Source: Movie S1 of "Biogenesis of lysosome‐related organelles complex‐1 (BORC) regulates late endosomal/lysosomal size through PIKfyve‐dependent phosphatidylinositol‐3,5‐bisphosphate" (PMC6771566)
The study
The authors use CRISPR/Cas9 to remove subunits of BORC, a protein complex on the surface of late endosomes and lysosomes known for its role in lysosome transport, from cultured cells, and examine what this does to the late endosomal/lysosomal system.

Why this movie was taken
It is part of the basic description of live HT1080 human fibrosarcoma cells with and without the BORC subunit Diaskedin. Left panel: wild type (WT). Right panel: Diaskedin knockout (KO). Cells were fed 10 µg/ml DQ-BSA for 12 h before filming; this is a quenched fluorescent protein cargo, taken up by endocytosis, that becomes bright when it is digested, so signal (white) reports compartments where cargo has been broken down. Time-lapse epifluorescence, one frame per second for about 3 min; the printed clock runs from 0 to 179 s. Scale bars 10 µm (given for the stills from this movie).

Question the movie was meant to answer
What do the DQ-BSA-positive compartments look like in cells with and without Diaskedin, where are they, and how do they behave over time?

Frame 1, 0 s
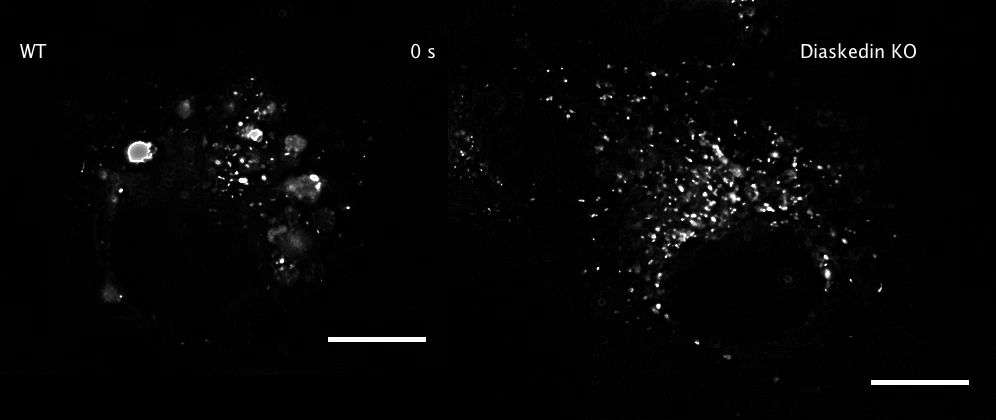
HT1080 cells take up DQ-BSA by endocytosis and carry it into late endosomes and lysosomes, where acid proteases cut it and relieve the quenching, so the signal marks compartments holding digested cargo. These organelles constantly meet, fuse, pinch apart and ride microtubules. In other work, BORC on their surface recruits the small GTPase Arl8, which couples them to kinesins for outward transport and also engages the HOPS tethering complex for fusion; without BORC, lysosomes typically gather near the nucleus. Removing the BORC subunit Diaskedin therefore tests both position and the fusion–fission balance that sets size.

After 12 h of feeding, both cells digest cargo, so Diaskedin is not essential for delivery or proteolysis. The wild-type cell holds a mixed population: small bright puncta beside several swollen bodies about 2–4 µm across, most of them dim, perhaps because cargo is diluted in a large lumen. The knockout cell holds far more, mostly submicron compartments, densest beside the dark nucleus but with many scattered outward, so clustering is only partial. Fewer fusions or more fission could explain this, but so could differences in uptake or between individual cells. One still frame cannot show motility.

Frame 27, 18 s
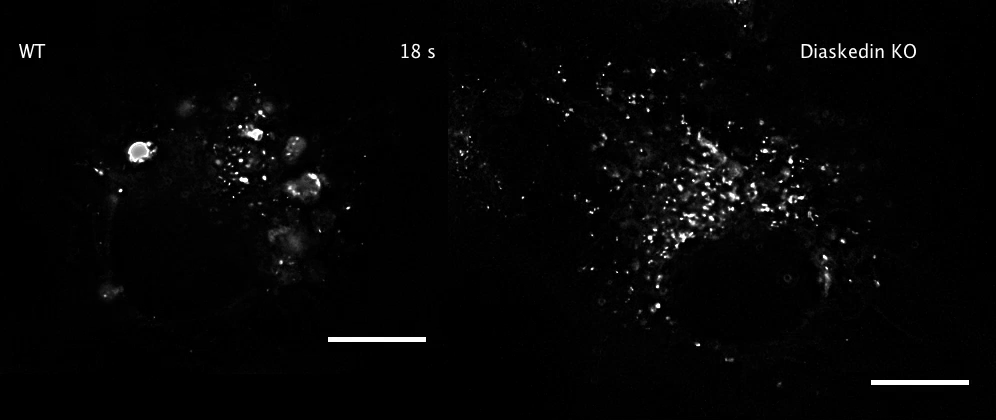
A small wild-type compartment on the outer side of the brightest swollen body is being stretched. It puts out a short bright extension at about 10 s and loses it within a second or so, then from 16 s is drawn out again into a process about 1 µm long, pointing away from the nucleus, that persists to 18 s. Repeated pulling on one side is what motors hauling a membrane tubule would produce, although a neighbouring lysosome passing alongside could look similar. Elsewhere most compartments only jostle and the overall layout holds.

The swollen wild-type bodies keep roughly their places, as expected for large organelles that are hard to haul through crowded cytoplasm. Their contents or close neighbours are restless: bright spots on one large body regroup within seconds, ending mostly along its edge. These may be small lysosomes touching its membrane or dense cargo shifting inside; epifluorescence cannot separate the two, and I see no clear fusion.

In the knockout, small scattered compartments change position, and a string of puncta comes to extend outward from the perinuclear mass, suggesting alignment along a microtubule or a thin tubule. Losing Diaskedin therefore does not freeze these organelles. A few ring-like compartments of roughly 1–2 µm persist among the small ones, so larger compartments are rarer, not absent.

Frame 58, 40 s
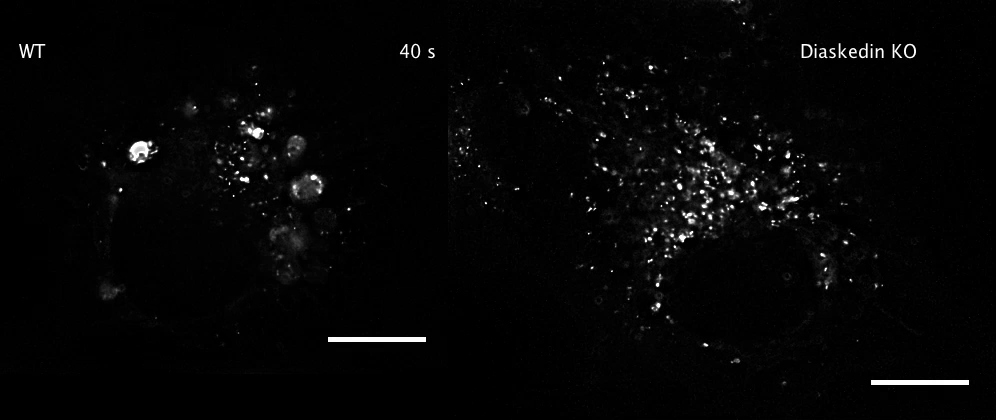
A small wild-type compartment divides, the clearest fission candidate so far. The process stretched from it since 16 s separates at about 20 s, and the released piece runs outward roughly 1.2 µm in 5 s, about 0.2 µm/s, before fading and drifting back slightly. The parent keeps its place but has lost about a third of its signal, and the two together carry about what the parent held before, as expected if cargo was shared out. Motor pulling followed by scission fits; an overlying lysosome that moved away is less likely but not excluded.

On one large swollen body, the bright mass at one side draws in over roughly ten seconds and by 40 s discrete puncta ring the margin. Small dark, round gaps move through its lumen from about 24 s. Unlabelled vesicles or undigested material inside a fluid lumen would do this, so some of the reshuffling is probably internal; merging of tethered lysosomes is not shown.

The brightest body shows a dark pocket at its lower side from about 20 s. Its signal was too strong at first to reveal internal structure, so the pocket may have formed then or only been uncovered as the signal faded.

The knockout builds no large body. Near the centre of its cluster, a bright spot separates from the rim of a ring-like compartment about 1.3 µm wide, and the line of signal extending from the perinuclear mass resolves into puncta.

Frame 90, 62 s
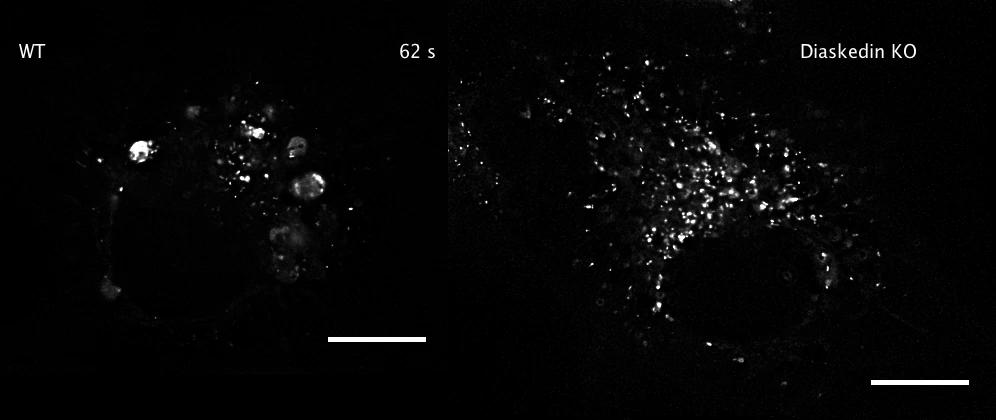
A knockout compartment on the outer side of the perinuclear mass tapers into what is probably a lysosomal tubule. From about 53 s a thin, curved line some 2 µm long reaches outward from the pointed end of this bright, elongated compartment, at first broken into dots and then nearly continuous, and it is still there at 62 s. Membrane tubules pulled by motors are a usual first step in lysosome fission and reformation, so this would mean that Diaskedin is not needed to draw one out. A faint ring already lay beside its path, so part of the line could belong to a neighbouring dim compartment.

The wild-type cell's swollen compartments keep reorganising without moving far. On the large body, the marginal puncta regroup every few seconds before gathering as an arc along one edge by 62 s. They stay distinct rather than spreading into the lumen; tumbling dense cargo or tethered small lysosomes fit better than completed fusion.

In a smaller dim neighbour, a round dark pocket lengthens into a slit by about 46 s and persists, while a bright punctum stays at the lower edge. The slit could be an internal membrane, an unlabelled inclusion or the boundary between two apposed compartments; the body does not separate. The brightest body keeps its dark indentation.

Otherwise the knockout's perinuclear concentration and outlying population persist, and no swollen body forms.

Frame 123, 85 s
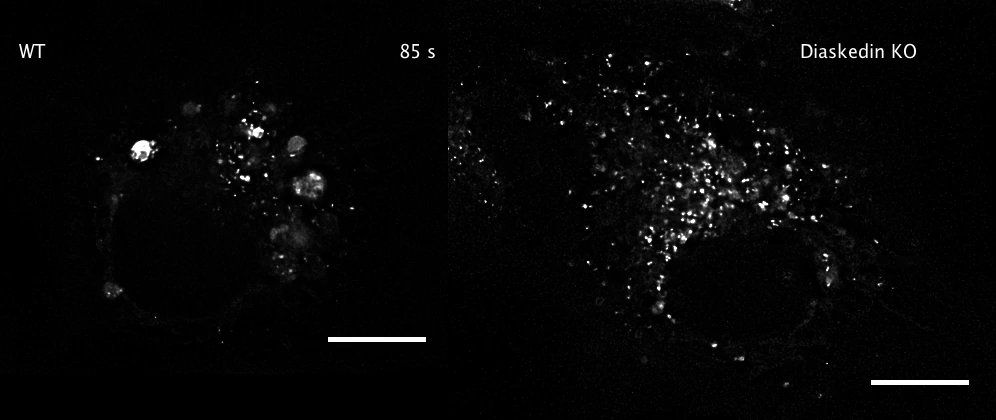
The knockout's tapered compartment pulls back its thin extension. The curved process stays attached until about 73 s; then, within two to three seconds, it disappears and the elongated compartment rounds into a compact spot. A tubule under tension that lost its anchor or motors would recoil this way, and no separated fragment is seen, so this looks like retraction rather than fission. Aligned neighbours bunching together remain possible. Nearby, the ring-like compartment no longer reads as a ring by about 76 s and leaves a few separate puncta, either because it has broken up or because puncta gathered around an unlabelled vacuole have dispersed.

The wild-type cell's swollen compartments keep rearranging internally while holding their positions. On the large body, the marginal arc breaks up, and by 85 s several puncta lie across its face, still distinct. This again favours mobile dense cargo or tethered small lysosomes over completed fusion. In the smaller neighbour, the dark slit shifts from the middle toward the lower, outer side between about 74 and 82 s and becomes a curved gap there, while the bright punctum at the lower edge stays in place. The slit was therefore not a lasting division; an unlabelled inclusion moving within the lumen fits well. The brightest body remains indented.

The rest of the knockout's small compartments jostle within a stable layout and still build no swollen body.

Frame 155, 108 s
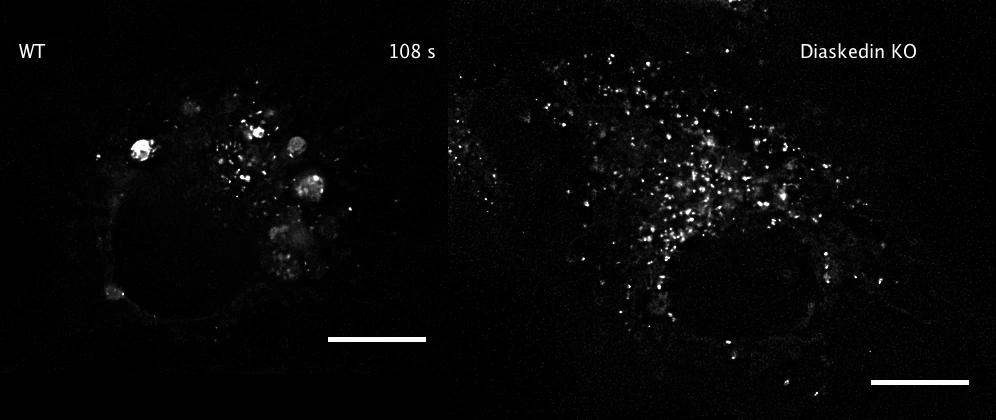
A knockout compartment beside the nucleus loses its cargo signal. It starts as a bright punctum against a dim body about 2 µm across; between about 87 and 94 s the punctum fades, leaving a broader, mottled patch with a dark centre. The signal there falls by about half between 85 and 108 s, while puncta 1–2 µm away stay sharp. Simple mixing into a closed, larger lumen should have kept most of that signal. Leakage from a damaged lysosome, or movement of this one organelle out of focus, fits better, with bleaching adding to the loss.

The wild-type cell's large compartments keep their places while their contents reshuffle. On the large body, the puncta spread across its face at 85 s gather into fewer bright spots, and by 108 s the strongest sits at its upper edge. The smaller neighbour still carries a dark inclusion on its outer side, and the brightest body stays indented. Farther out, a faint spot hovers around a small bright compartment, separates by about half a micron at 93–96 s and comes back, as a tethered partner would.

Across the nucleus from the knockout's main cluster, one small compartment creeps about 1.4 µm toward a neighbour over the interval, with no visible fusion. That is far slower than typical motor-driven runs, suggesting drag, tethering or brief, interrupted motor engagement. The perinuclear concentration holds.

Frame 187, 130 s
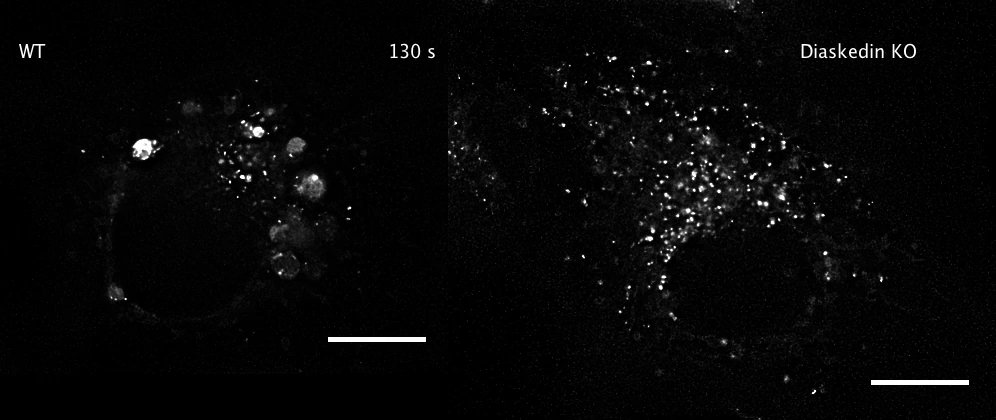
A small wild-type compartment makes a slow directed move and leaves a piece behind. Lying on the outer side of the brightest swollen body, it travels about 1.6 µm away from the nucleus by 130 s, mostly between about 114 and 122 s at roughly 0.15 µm/s. A faint spot that had been touching it stays where it was, and the gap between them grows to more than a micron. This may be the last step of a fission or the release of a tethered neighbour. Motor pulling along a microtubule fits, probably by kinesin, but microtubule polarity and BORC's involvement are not shown.

The swollen bodies remain in place. Beside the nucleus, a mottled dim one becomes a rounder body with a clearer rim. A bright punctum sits at its lower edge from about 118 to 126 s, and by 130 s bright signal marks both this side and the opposite rim. Internal cargo may be turning over, or tethered lysosomes may be moving around it; a focus change could also sharpen the rim. On the large body, puncta regroup again, leaving one prominent spot at its upper edge.

The knockout's diffuse patch beside the nucleus fades into the background without re-forming a punctum, as expected if its cargo has leaked away or the organelle has left focus. Small compartments keep the same perinuclear and scattered layout.

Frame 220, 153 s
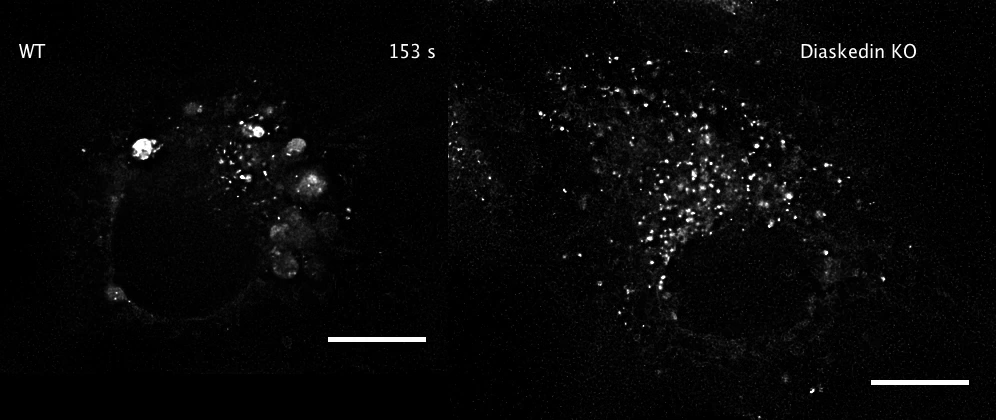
A dark, round inclusion shows itself inside a smaller wild-type swollen body. At about 144–148 s it sits at the body's outer side, under a micron across, enclosed by a thin rim of signal, with bright cargo pressed against it; by about 150 s it is no longer seen. An unlabelled vesicle or undigested mass rolling in a fluid lumen fits, since it is surrounded by digested cargo, though an indentation by an outside organelle seen from above is possible.

On the large body, the bright patch at the upper edge stays while several puncta come and go over the rest of its face, still distinct at 153 s, so fusion remains unproven. The body beside the nucleus loses its clear rim within about ten seconds and becomes mottled again. The rim was therefore a passing arrangement of cargo or attached lysosomes, or a focus effect, rather than lasting maturation.

At the wild-type cell's outer edge, two small compartments sit about 1 µm apart without merging. A third is visible about 2.5 µm beyond them from about 136 to 141 s, nearly stationary, then disappears; crossing the focal plane explains this better than passing on a microtubule.

The knockout loses a few puncta below the nucleus, and one is seen far out on its flank from about 138 s, its origin unseen. Small outlying compartments persist, and no swollen body forms.

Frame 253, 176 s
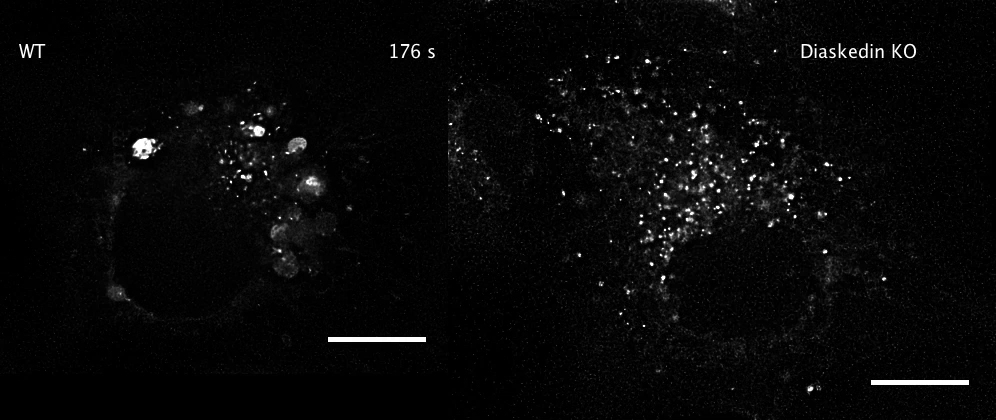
The wild-type cell's swollen compartments keep turning over their contents in place. On the large body, signal stays concentrated in irregular bright patches toward its upper side and by 176 s forms a compact cluster there. Cargo spreading through the lumen would have evened out over this time, so mobile dense cargo or tethered lysosomes still fit better. Its smaller neighbour shows a dark pocket along its lower side at about 156–161 s, then a bite in its lower, outer edge from about 165 s, as a shifting unlabelled inclusion or membrane fold would produce. At the cell's outer edge, one member of the pair blurs where it sits from about 155 s and is nearly gone within a few seconds, while the other stays in place; departure from the focal plane fits this better than fusion.

The knockout's puncta beside and below the nucleus dim or disappear. Across the cell, signal has fallen several-fold relative to the image noise since about 45 s, so bleaching is substantial and the loss of faint compartments says little about biology. The remaining compartments are more often round than at the start, when more were stretched or ring-like; tubules may have retracted, or their thin parts may have bleached below detection. They remain perinuclear and scattered. Across nearly three minutes they move without building a swollen body. The size contrast is therefore stable in these two cells, although its cause, altered fusion, fission or cargo supply, stays unresolved.

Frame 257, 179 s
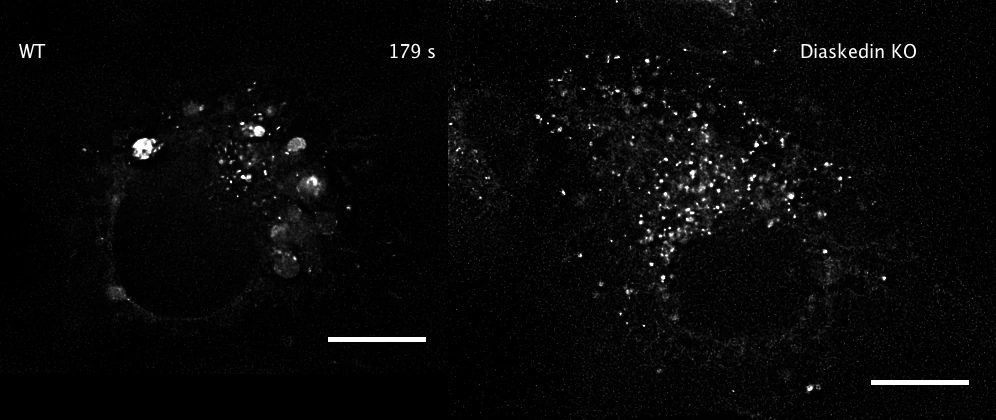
Neither cell changes its overall organisation in these last three seconds, but cargo in the wild-type cell's swollen compartments is still moving. On the large dim body, the compact bright cluster reshapes into a hooked arch by 178–179 s and stays distinct from the dimmer surroundings. In the lowest swollen body, bright puncta along the upper margin shift within about two seconds, with one now on the outer side. Movement this fast, without displacement of the host organelle, again fits dense cargo tumbling in a fluid lumen or small lysosomes tethered to its surface; no fusion is resolved. The neighbour's lower notch persists.

The knockout's small compartments only jostle, keeping their perinuclear concentration and scattered outliers. In this pair of cells, losing Diaskedin therefore goes with many small, still mobile, digestion-competent compartments rather than large ones. A shift from fusion toward fission, perhaps through weaker Arl8–HOPS tethering, is plausible, but this movie does not measure either rate.

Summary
HT1080 cells deliver endocytosed DQ-BSA to late endosomes and lysosomes, where proteolysis makes it fluoresce. At 0 s both cells contain digested cargo, so delivery and proteolysis do not require Diaskedin. The wild-type cell holds small puncta and several swollen bodies of about 2–4 µm. These bodies stay nearly in place for three minutes while their contents or attached neighbours rearrange: on one large body, puncta lie at the margin at 40 s, regroup repeatedly and form a hooked cluster at 179 s. Fusion is never resolved. A small wild-type compartment stretches and divides at about 16–20 s, the best fission candidate, and its product runs outward; another creeps outward about 1.6 µm between 112 and 130 s, leaving a spot behind. The knockout holds many mostly submicron compartments, densest beside the nucleus but also scattered outward. One draws out a tubule-like process from about 53 s that retracts at 73–76 s; another loses its cargo signal from about 87 s. None builds a large body. Signal in both cells bleaches, so late fading is not evidence of turnover.

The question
The movie answers partly. Appearance is clear for these two cells: the wild type has fewer compartments with several swollen ones, whereas the knockout has about twice as many, with only rare dim bodies or rings of about 1–2 µm. The contrast lies in the swollen bodies and in number: the small puncta look alike in size in both cells. By electron microscopy, the authors report mean lysosome diameters of about 410 nm in wild-type and 311 nm in Diaskedin-knockout HT1080 cells [PMC6972631], a difference too small to see here, so the swollen bodies are not typical. Position is less clear: knockout compartments concentrate beside the nucleus, yet many lie farther out than any common wild-type position, so this pair does not show the knockout to be more perinuclear. Behaviour is only partly answered. Typical displacement of tracked small compartments over 5 s is similar, about 0.1 µm. Runs of at least 1 µm at more than about 0.2 µm/s are few in both (12 wild type, 11 knockout) although about three times as much compartment time was followed in the knockout; this hints at fewer runs without BORC, but crowding and noise limit the comparison. One main cell per genotype cannot establish a general effect, nor separate reduced fusion, increased fission or altered cargo supply.

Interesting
First, puncta on swollen wild-type bodies reshuffle within seconds yet stay distinct (0–179 s), and dark, round inclusions shift within two of these bodies, once with a rim of cargo around them (144–148 s). Unlabelled vesicles and dense cargo in a fluid lumen probably explain much of this, though tethered lysosomes could contribute. LAMP1 membrane labelling with fast confocal z-stacks, or correlative electron microscopy, would distinguish these.

Second, swollen bodies in the same wild-type cell differ greatly in brightness. The brightest shows a lasting dark pocket from about 20 s, but its early signal was too strong to show internal structure, so when the pocket formed is unknown. The bodies may differ in cargo load, dilution or proteolysis. A non-quenched cargo, pH sensor and cathepsin probe could test it.

Third, both cells may show steps of lysosome fission: a divided compartment in the wild type and a retracting tubule in the knockout. The authors link BORC to PIKfyve-dependent lipid production controlling lysosome reformation [PMC6972631], so altered tubule formation or scission is a reasonable guess, but two events cannot test it. Diaskedin rescue and PIKfyve inhibition, with tubules, scissions and sizes counted across many cells, would.

